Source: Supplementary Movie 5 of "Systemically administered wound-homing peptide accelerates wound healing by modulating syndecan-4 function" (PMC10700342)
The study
The authors work with CAR, a 9-amino-acid cyclic peptide that homes to wounds, and test what it does in mouse skin wounds and in cultured keratinocytes, and whether the cell-surface proteoglycan syndecan-4 and the small GTPase ARF6 are involved.

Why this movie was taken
It is a scratch assay on HaCaT human keratinocytes, grown nearly confluent on fibronectin, scratched with a pipette tip, washed, then given peptide. Label-free brightfield time-lapse, 10x objective; no fluorescent marker. Six panels. Top row (CTRL KD): cells transfected with control siRNA. Bottom row (ARF6 KD): cells transfected with siRNA against ARF6. Columns, left to right: NIL (vehicle, no peptide), CAR (10 µg/ml), mCAR (10 µg/ml of a mutated CAR with almost no homing activity, as control). In each panel the smooth strip is the cell-free scratch, with a cell sheet on either side. 30 min per frame, 20 h in total; no clock or scale bar shown.

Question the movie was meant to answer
How do the cell sheets and the scratch change over time in each peptide condition, and does reducing ARF6 make any difference?

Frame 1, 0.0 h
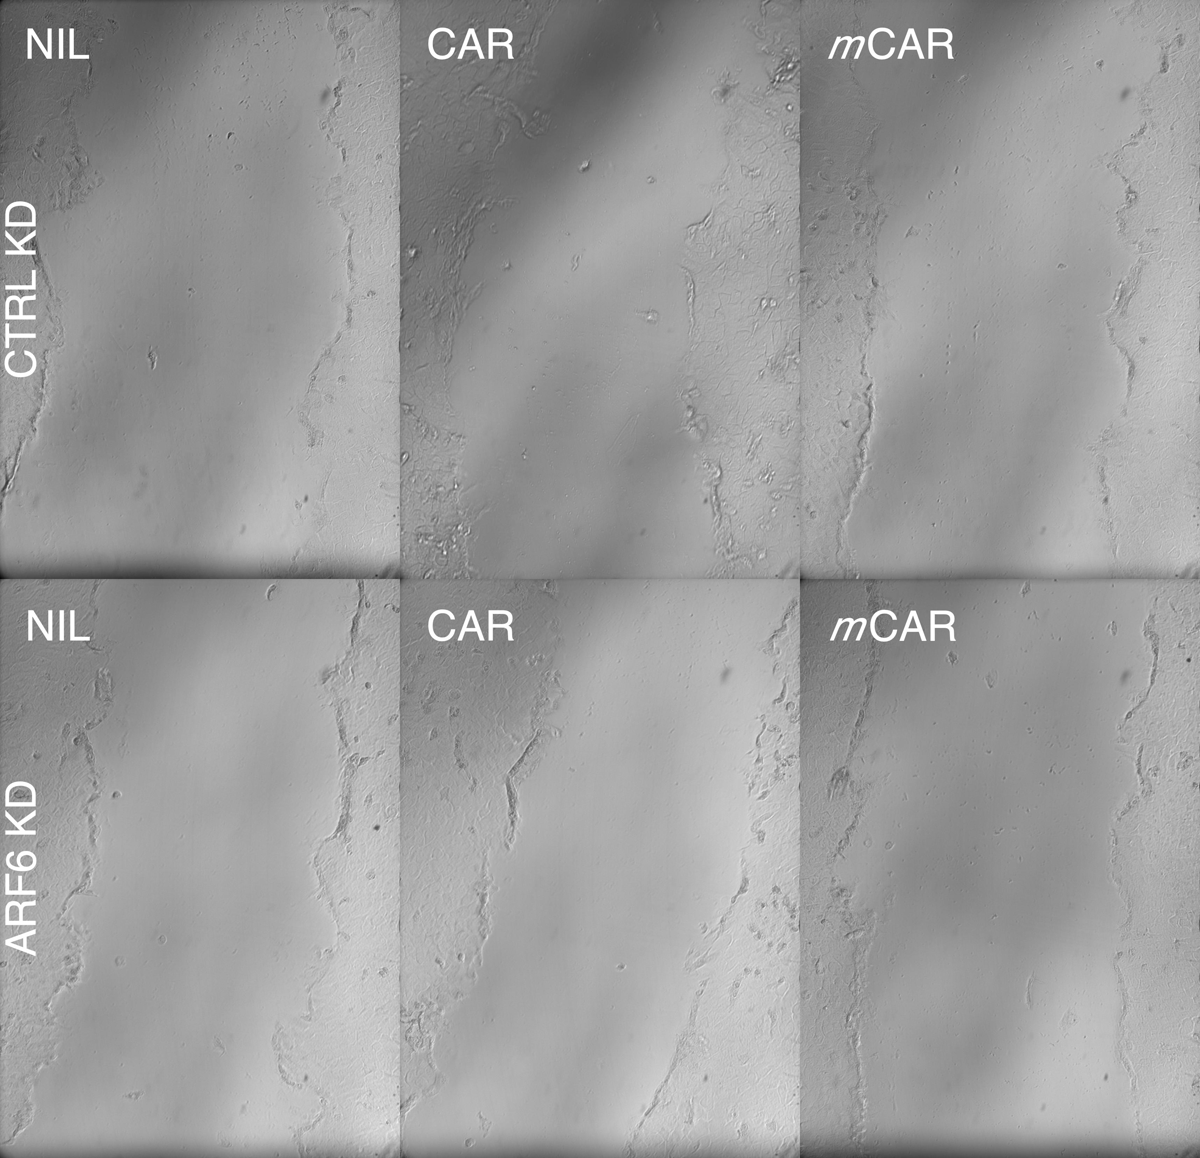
HaCaT keratinocytes form a cohesive epithelial sheet, its cells tied together by cadherin junctions and attached through integrins and syndecan-4 to the fibronectin beneath. When a scratch removes their neighbours, the cells at the new margin normally polarise, push Rac-driven lamellipodia over the bare matrix and pull the rows behind them along. That advance needs adhesions to be continually dismantled and rebuilt. In other cells, syndecan-4 signals to ARF6, a GTPase that steers integrin recycling, and so sets how fast adhesions turn over. The experiment asks whether CAR pushes keratinocytes into this migratory state, whether the mutated peptide fails to, and whether the response depends on ARF6.

At this point all six sheets are freshly wounded and none has visibly begun to close. The margins are jagged and in many places thickened into ridges, clear in the ARF6-depleted vehicle sheet, where the tip has probably torn and rolled back the cell layer. No broad, thin lamellipodia can be made out, and the gaps hold only scattered debris or loose cells. The control-siRNA sheet given CAR starts with a somewhat narrower gap and rougher, more disrupted flanks than its vehicle neighbour, so each wound's progress should be judged against its own starting margins.

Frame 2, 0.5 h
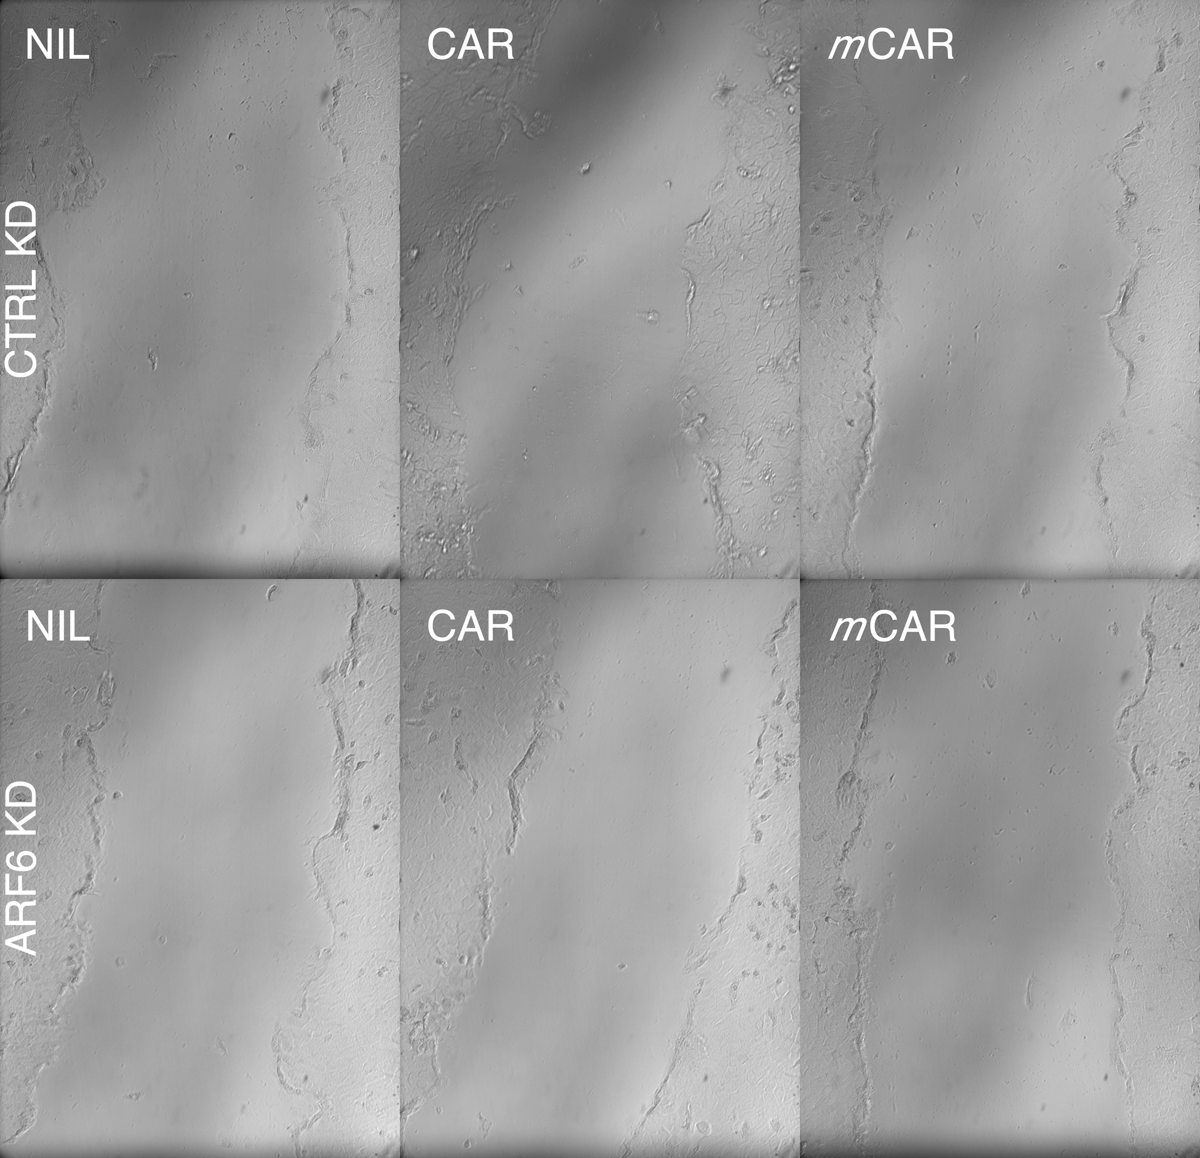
The sheets start to stir within half an hour of wounding, but unequally. The vehicle and CAR sheets on control siRNA and the ARF6-depleted CAR sheet are still mostly in the lag, their edge tissue creeping about a tenth of a cell width. Both mCAR sheets and the ARF6-depleted vehicle sheet already carry their edge tissue inward by roughly a quarter of a cell width. No gap has narrowed by more than a few per cent. The folded ridges in the ARF6-depleted vehicle sheet persist and its margins keep almost the same outline. Because the early movers include mCAR and ARF6-depleted wounds, they do not single out CAR or ARF6.

This probably reflects cells at the edge relaxing, unfolding and re-spreading on the fibronectin after the tear, together with the first pull of the front. In other epithelia, damage signals such as calcium waves and ERK activation spread within minutes, but building polarised lamellipodia and transmitting pull to the rows behind takes longer. No broad lamellipodia can be resolved here, though thin ones could escape brightfield at this magnification. It is too early to judge a peptide effect.

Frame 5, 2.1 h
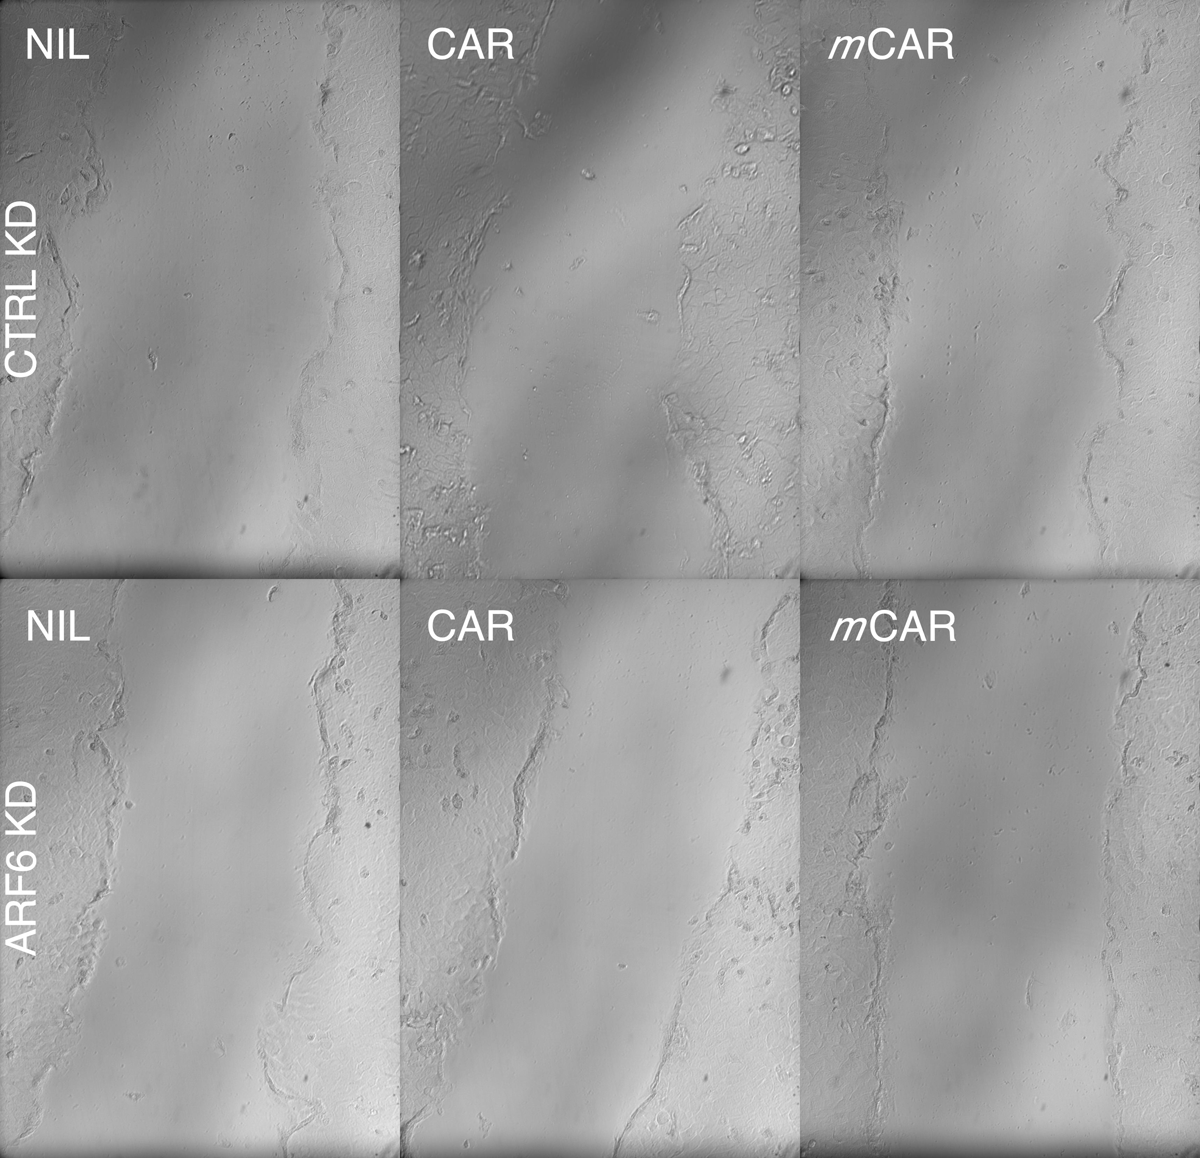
The keratinocytes now advance as sheets in all six wounds. Since 0.5 h the facing margins have each moved inward by up to about one cell width, while debris on the bare fibronectin stayed put, so this is tissue movement. The control vehicle and ARF6-depleted CAR sheets built up speed over the interval. The ARF6-depleted mCAR sheet, quick at first, is already slowing. The small shifts at 0.5 h were therefore already the start of migration.

The torn ridges, clearest in the ARF6-depleted vehicle sheet, move forward with the margin and largely keep their shape. The rows around them are therefore moving together, probably coupled through cadherin junctions and pulled by lamellipodia too thin to resolve here. Some unfolding and re-spreading may add to the gain.

CAR gives no visible advantage yet: in both rows the vehicle sheet has advanced at least as far as its CAR counterpart. The ARF6-depleted sheets as a group have moved at least as far as the controls, so remaining ARF6 or other adhesion-turnover routes suffice for this early advance. In the control CAR wound, which has gained least, rounded cells persist on the disrupted flanks, perhaps slowing its start.

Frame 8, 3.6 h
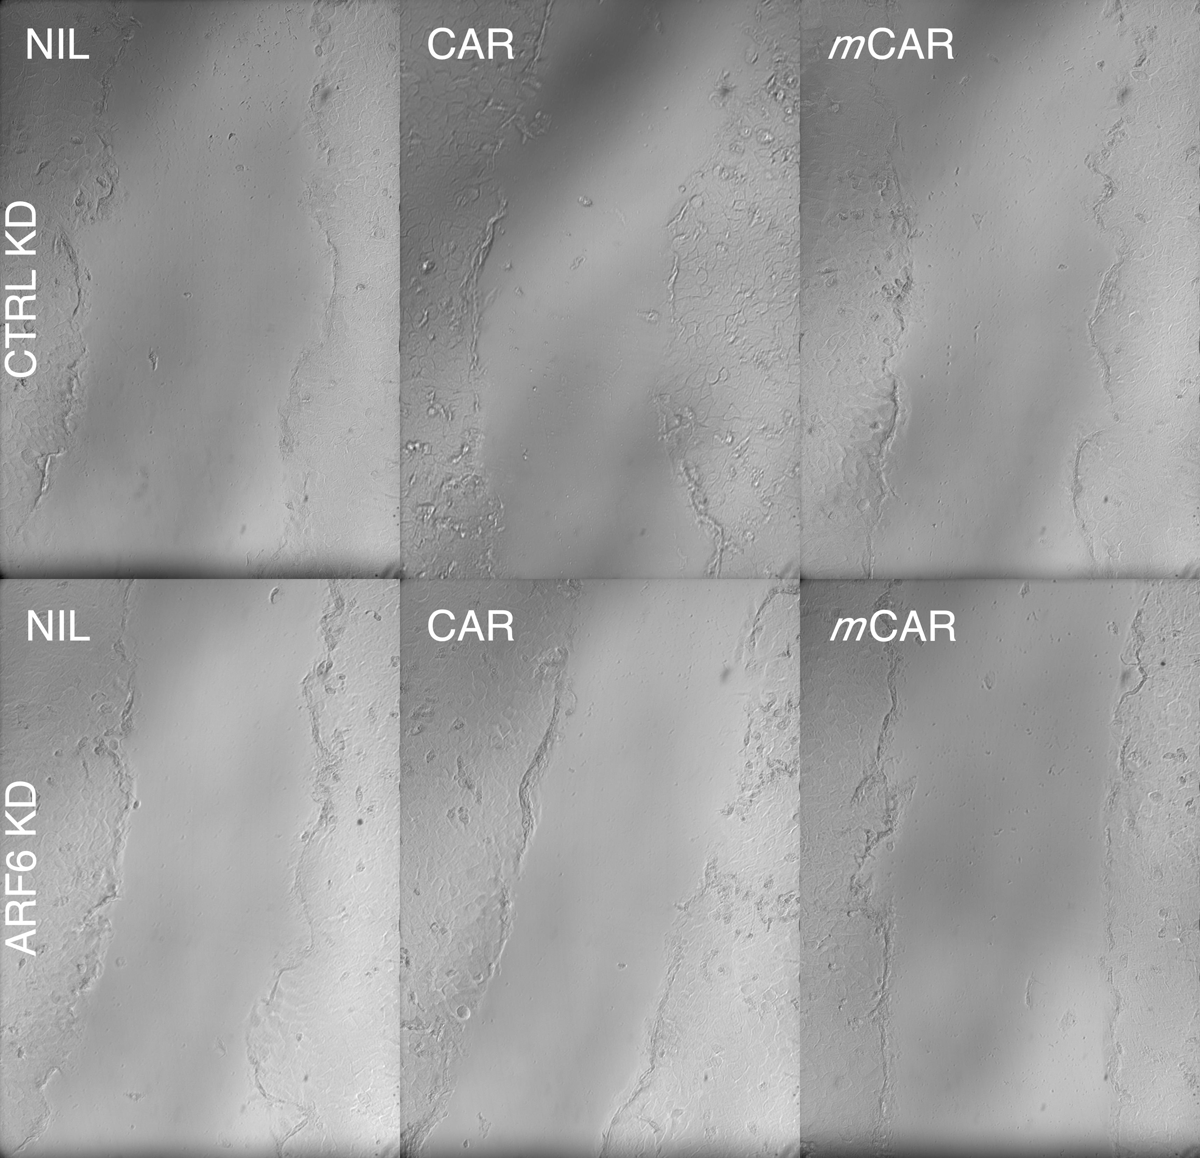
The two knockdown rows begin to separate. Control-siRNA sheets hold or nearly hold their pace, gaining about a cell width per side, somewhat less with mCAR. The ARF6-depleted sheets brake: tissue at their margins, which moved as fast as the controls or faster before 2.1 h, now slows to half that speed or less. Ridges in the ARF6-depleted vehicle sheet still ride forward with the cells behind them, which fits cadherin-coupled movement.

In the control CAR wound, the folded edge along part of one margin opens into a flatter front, and polygonal cell outlines become distinct behind it, although a small focus change could sharpen them. These keratinocytes are probably re-spreading and renewing contacts on the fibronectin, so some of their gain is unfolding as well as migration. That wound now almost keeps pace with its vehicle neighbour, but rounded cells persist and no CAR advantage is established.

The ARF6-depleted CAR sheet still gains about three quarters of a cell width per side, while the ARF6-depleted mCAR sheet gains least, about a third. Early braking across the row would fit adhesions that turn over too slowly; in fibroblasts, Arf6 knockdown stabilises focal adhesions [PMC3605578]. Variation between wounds remains possible.

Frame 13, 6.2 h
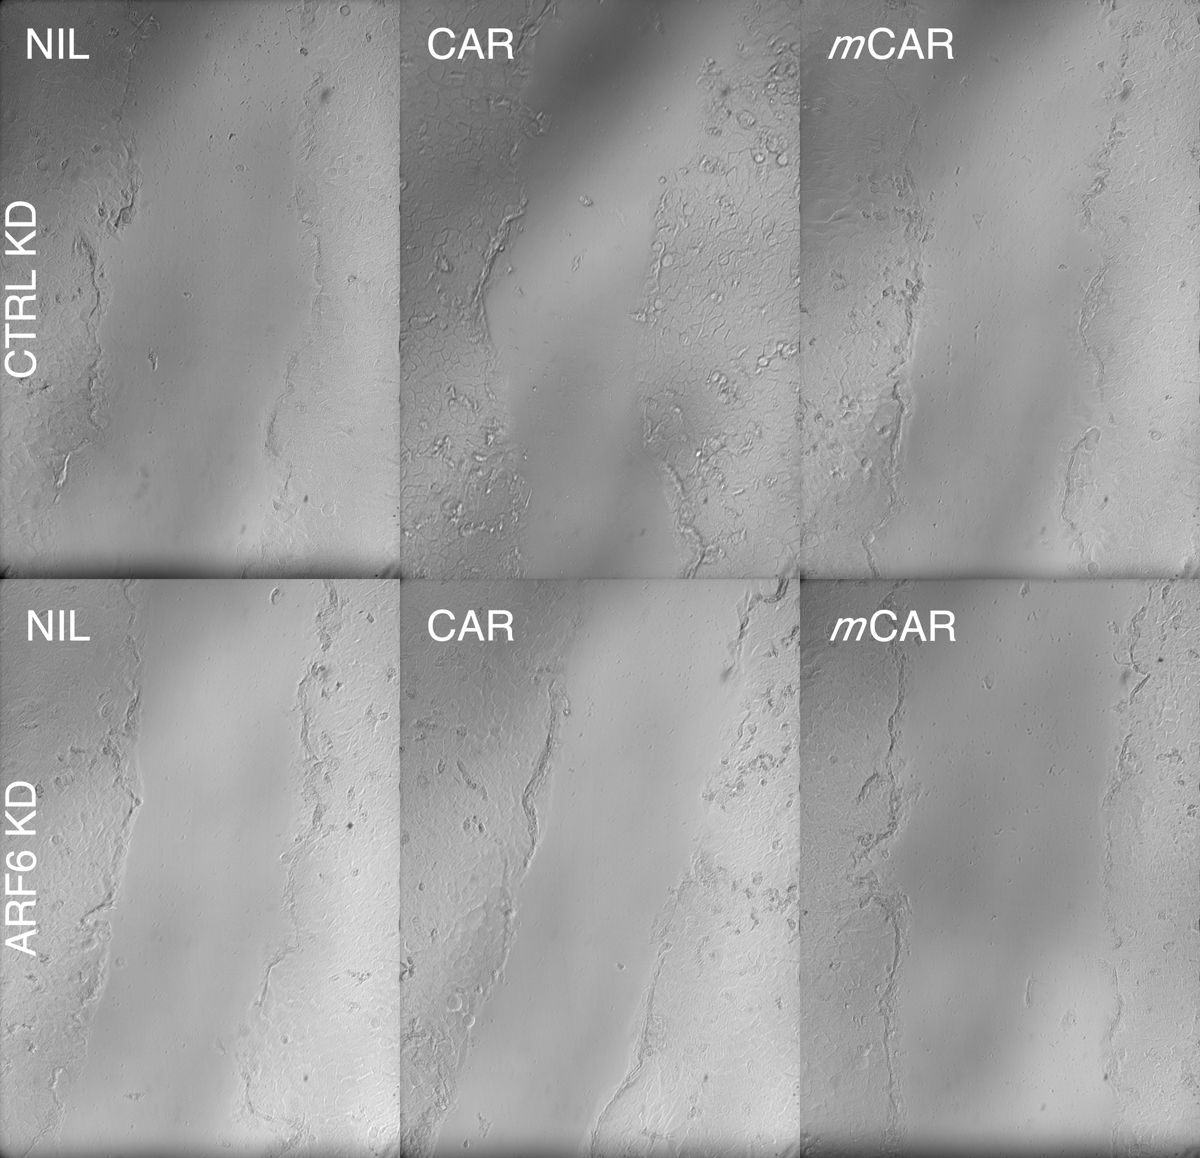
The control-siRNA sheets keep advancing while the ARF6-depleted sheets slow further, and the control CAR wound shows the first hint of an advantage. Its margins gain well over a cell width per side and up to about two along their flatter stretches, more than mCAR and somewhat more than vehicle. Spread polygonal cells lead there, and next to one persistent ridge a thin front seems to have moved out ahead of it. These keratinocytes are probably crawling out from under the folded tissue on fresh fibronectin adhesions, so the ridge no longer marks the true leading edge.

In the ARF6-depleted row the vehicle and CAR sheets gain only about two thirds of a cell width per side, roughly half what their control counterparts gain, and CAR is no better than vehicle. The mCAR sheet again gains least. Their folds also lie slightly behind a thin flat front, so cells there still spread. This would fit a need for ARF6-driven integrin recycling to keep adhesions turning over, but adhesions are not visible here. The control vehicle wound also moves well, and the CAR wound's disrupted flanks had more re-spreading to do, so the CAR difference remains tentative.

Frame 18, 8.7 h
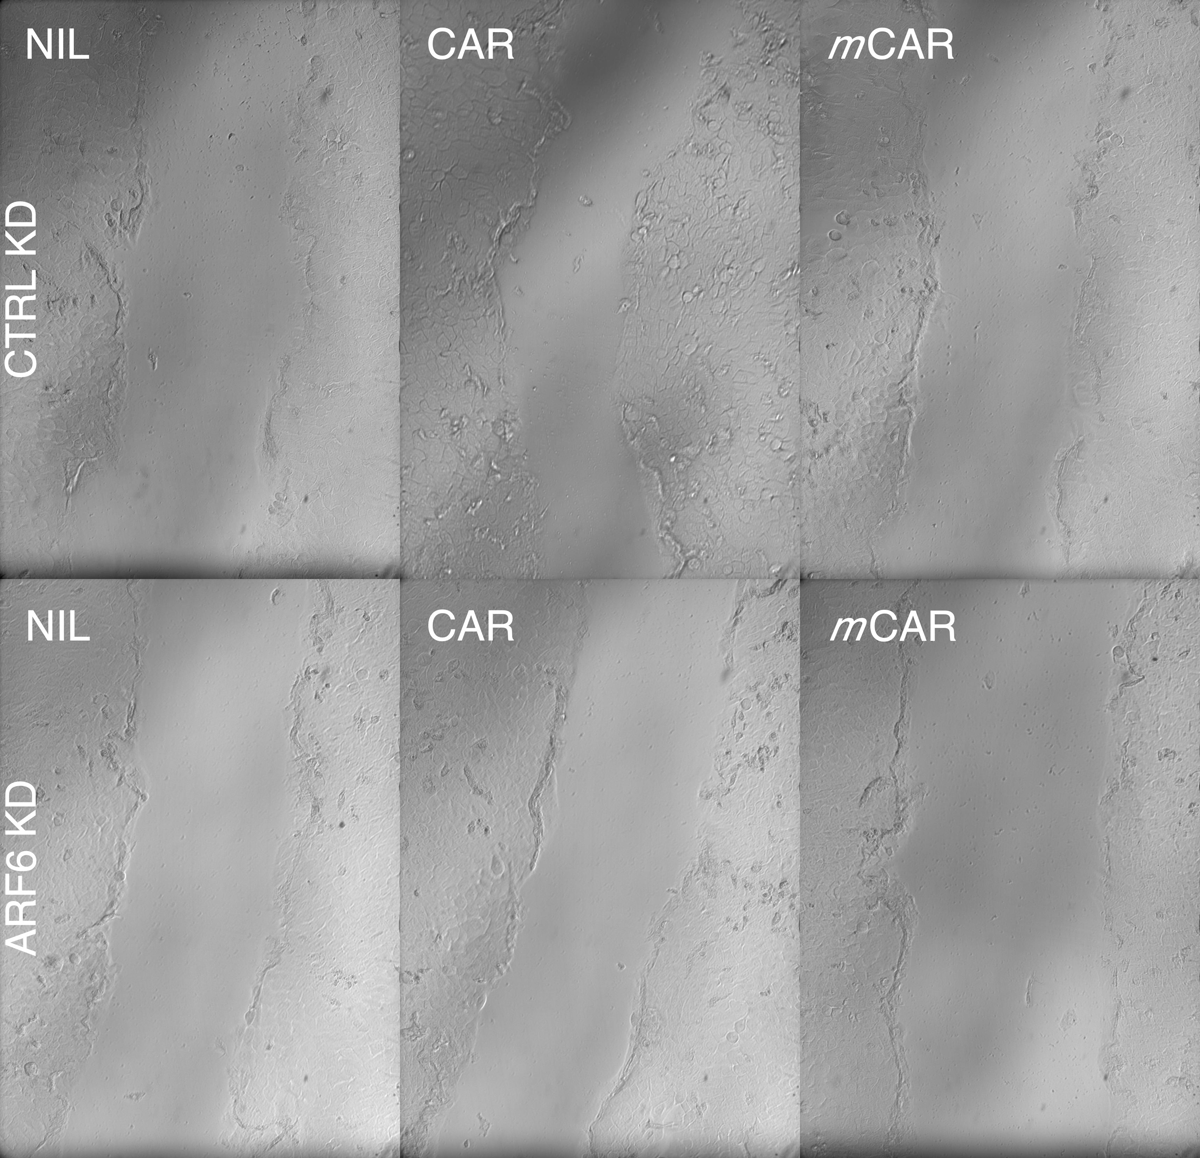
The control-siRNA CAR wound keeps the pace of the previous interval and narrows quickly from both sides. A broad, flat front of spread cells gains roughly one to two cell widths and overtakes much of the ridge line. The opposite fold shrinks as its cells seem to unroll onto the fibronectin. The control vehicle sheet gains nearly as much, mainly where its dented margin fills in, so CAR is clearly ahead only of mCAR.

All three ARF6-depleted sheets advance about a third of a cell width per side, two to four times less than their control counterparts, and CAR does not set its sheet apart from vehicle. Their ridges stay upright, yet thin cells have spread past them onto the fibronectin, by two or three cells along one vehicle margin. The folds therefore do not cap the edge, and these cells can still protrude. Slower integrin recycling, and so slower adhesion turnover, could explain the small net gain, but wound-to-wound variation remains possible.

Well behind the control mCAR margin, a large cell rounds up and is then replaced by two smaller round cells, probably a mitosis. The sheet can thus add cells, though such an isolated division cannot explain the margins' advance.

